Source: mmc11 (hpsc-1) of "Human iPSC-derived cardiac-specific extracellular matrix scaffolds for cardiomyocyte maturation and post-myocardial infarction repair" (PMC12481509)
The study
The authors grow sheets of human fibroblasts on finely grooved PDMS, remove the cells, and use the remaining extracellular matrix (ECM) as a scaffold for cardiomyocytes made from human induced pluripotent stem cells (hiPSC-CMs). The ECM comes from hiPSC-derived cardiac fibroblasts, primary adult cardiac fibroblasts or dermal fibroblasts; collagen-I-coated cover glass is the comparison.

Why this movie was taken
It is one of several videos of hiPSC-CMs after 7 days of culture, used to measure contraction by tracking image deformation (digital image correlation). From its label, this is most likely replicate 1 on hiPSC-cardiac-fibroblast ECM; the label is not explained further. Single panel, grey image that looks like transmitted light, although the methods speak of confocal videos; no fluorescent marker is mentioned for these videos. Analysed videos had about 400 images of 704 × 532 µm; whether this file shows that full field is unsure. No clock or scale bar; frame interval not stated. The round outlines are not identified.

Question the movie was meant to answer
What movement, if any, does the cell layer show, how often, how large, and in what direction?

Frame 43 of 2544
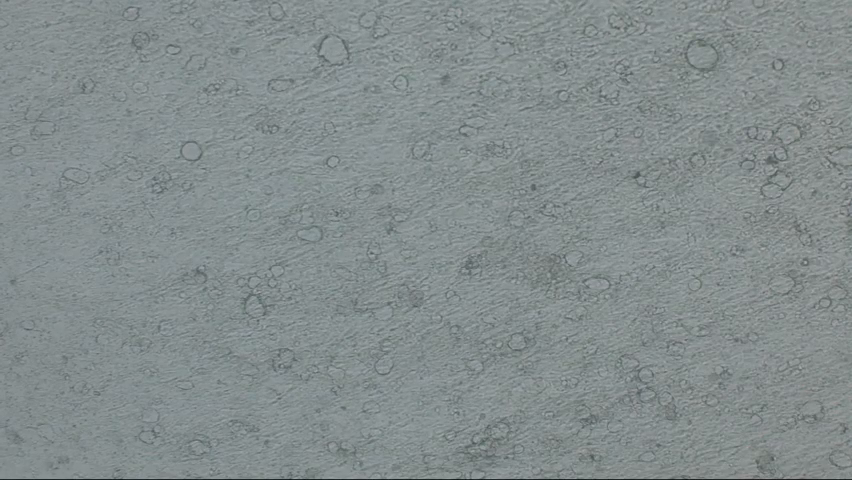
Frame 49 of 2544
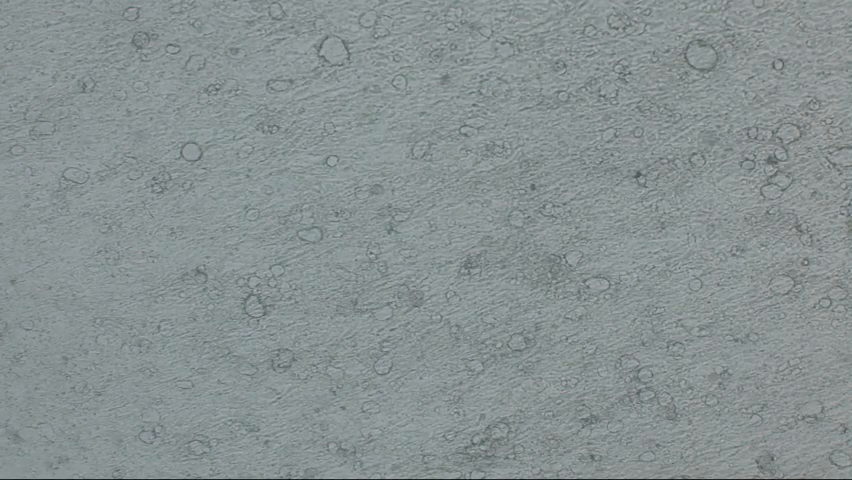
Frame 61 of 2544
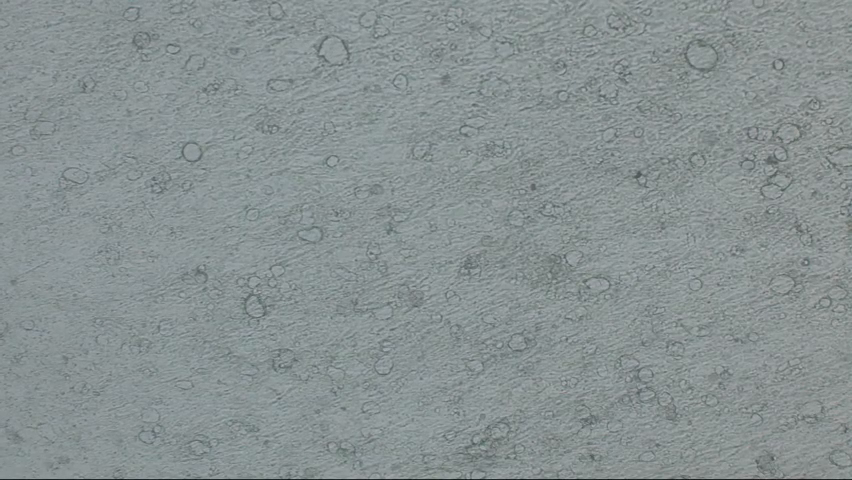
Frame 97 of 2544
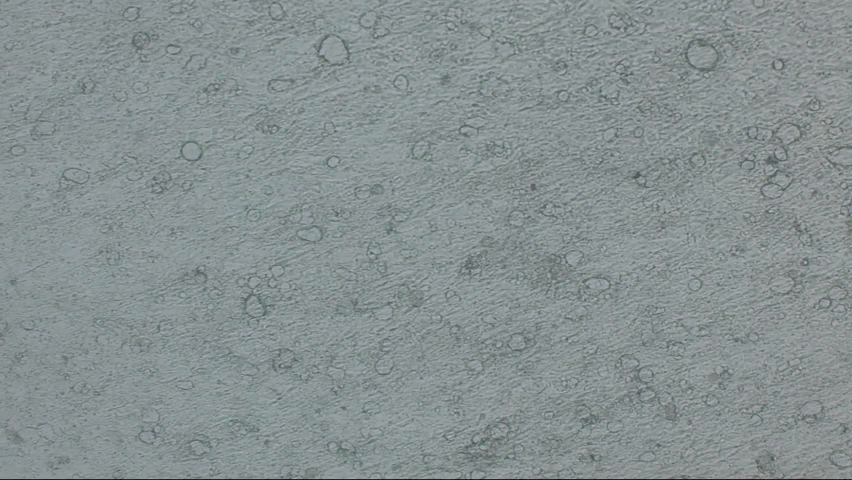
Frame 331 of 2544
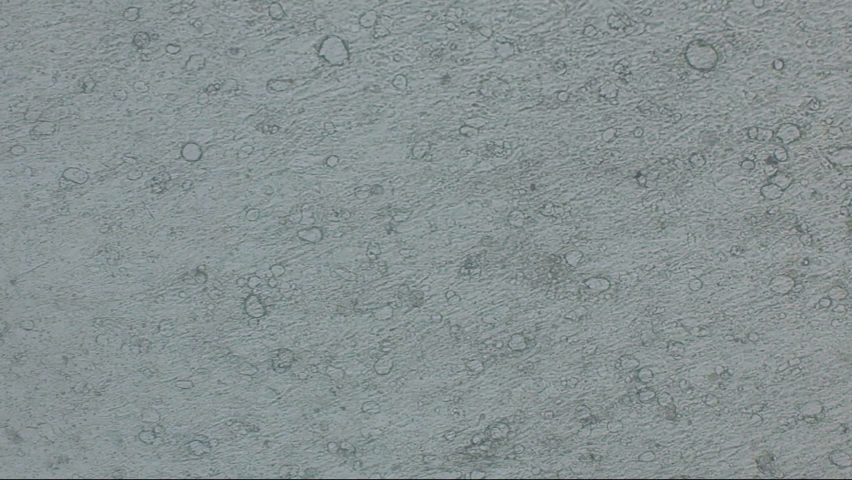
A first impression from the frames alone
The pacemaker may be much steadier than the 50-60 frame spread suggests: interval lengths look quantised and form a sawtooth. In the recorded onsets from 39 to 1354, intervals are mostly 54-58 frames, and a shorter one of 50-51 recurs every five or six beats (208-259, 538-589, 808-859, 1139-1189). A uniform rhythm of about 54.8 frames fits these 25 onsets, and the residuals climb by about five frames and then reset at each short interval. Note 12 also reports nearly identical successive images. The simplest inference is that each distinct image lasts about five file frames and the true period is slightly under eleven distinct images, so apparent beat-to-beat variability is largely sampling. The underlying rhythm would then be steady to within a few frames over 25 beats. That steadiness could come from a stable pacemaker or from external pacing, which the background does not mention.

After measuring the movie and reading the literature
Beat timing scatter mostly reflects slow frame updates
In the first half of this movie of beating human heart-muscle cells, most of the apparent timing scatter over 23 beats is explained by a picture that seems to change only once every six file frames, but the later beats are not explained this way.

The reader asked whether the uneven beat intervals in this sheet of human heart-muscle cells are real. For 23 beats in the first half of the movie, mostly they are not. For the rest of the movie the question stays open.

The test that would settle it, frame-by-frame updates in this file, cannot be run: only every fifth frame is available. The picture rate therefore comes partly from sister movies.

The sheet contracts briefly and relaxes slowly, every 54.6 file frames between 151 and 1353. All four short intervals the reader listed are there, and residuals of a straight line rise and reset as described. In hpsc-2, decoded at every second frame, large changes come once per six frames, and the main movie's first part shows a matching pattern. A beat thus spans about nine pictures, not eleven. A perfectly regular clock seen through a six-frame hold fits the 23 onsets to 0.8 frames, against 1.95 for a line; other holds fit worse, and none of 300 residual permutations does as well. Real jitter is then about 1.4% of the period, 0.3-3%, if the assumed contraction shape is right.

Several results go against a wider claim. Held-out beats are predicted little better than by a line (2.75 v 3.08 frames). The later stretch, 13 beats, gives no support (p 0.23). In sister movies the model succeeds in four of six stretches: twice in pri-1, in hpsc-3 (where a three-frame hold ties) and weakly in collagen-1. It fails in hpsc-4 and in late collagen-1, where real variability or slips remain possible.

At 1413, 1673 and 2478 the next beat comes 10-15 frames early and the phase stays shifted. In hpsc-2, hpsc-4 and pri-1 similar events coincide with truncated contractions, suggesting lost pictures. None of the three here is clearly truncated, so genuine early beats are not excluded.

Pacing is unlikely: periods range from 44 to 56 frames between dishes, and the paper describes pacing only for optical mapping.

The paper plots mean beat frequency (Fig. 6B) and cites about 400 images, close to 2544/6. It gives no camera rate or interval variability, and its 22 cycles are half of the beats I count. Spontaneous hiPSC-derived clusters vary by about 3% at 2 kHz (PMC6773847), so a regular rhythm is ordinary; sampling distortion is also known (PMC8927864).

The lesson is technical: beat-to-beat differences below about six file frames in these videos should not be read as biology. The pacemaker mechanism was not tested.

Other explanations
(1) Real beat variability of 2 or more frames in 151-1353: simulated interval SD at jitter 2 is 2.45-3.62 (5-95%), above the observed 2.22, and permutations never fit as well. About 10%. It remains open for mmc14 and late mmc4, where the clock fails. (2) External pacing: periods differ (about 54, 54, 54, 45, 44, 56 frames), mmc4 wanders from 46 to 70 frames, and the paper mentions pacing only for optical mapping. About 3%. (3) Late 40-45-frame intervals: pictures lost in recording v true early beats. For loss: in mmc12 (263), mmc15 (491) and mmc14 (1391) short intervals coincide with truncated contractions; the mmc15 loss is 12 frames, two pictures. Against: in main, 0 of 3 short intervals shows a truncated contraction (14, 20, 15 frames v median 16), and the relaxation curve is faster than average in two and slower in one, within about 2 z. Undecided in main: loss about 55%, early beats about 45%. (4) Encoder stall: flat stretches near 301, 901, 1501, 1801, 2401 distort a few onsets only.

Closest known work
Nearest: PMC6773847 (opened, passages): spontaneous hiPSC-derived clusters, interval CV 0.030 +/- 0.003 (hESC 0.020 +/- 0.002), 2 kHz electrodes. Same: few-per-cent regularity without pacing; differs: electrodes, clusters. PMC8927864 (opened, passages): low sampling rate distorts interval variability and interpolation corrects it; differs: human pulse and ECG. PMC3984432 (opened, passages): digital image correlation of single hiPSC-CMs at 30-50 frames per second; no test of repeated pictures. What is left as new: only the diagnosis of this file's picture rate, a technical note. Not opened (openings only): PMC6403385, PMC5106508, PMC5968354.

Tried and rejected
Five-frame hold (rms 2.06, no better than a line) and holds 0, 3, 4, 7, 8 for the first stretch. One rhythm for the whole movie (residual SD 5.7). Interval shuffling alone as null: too lenient, because it turns regular onsets into a random walk; replaced by residual permutation. Diastolic level as a clock for early beats v lost pictures: inconclusive in main, unusable in mmc13 where drift dominates. Full-rate check in main: impossible with every 5th frame.

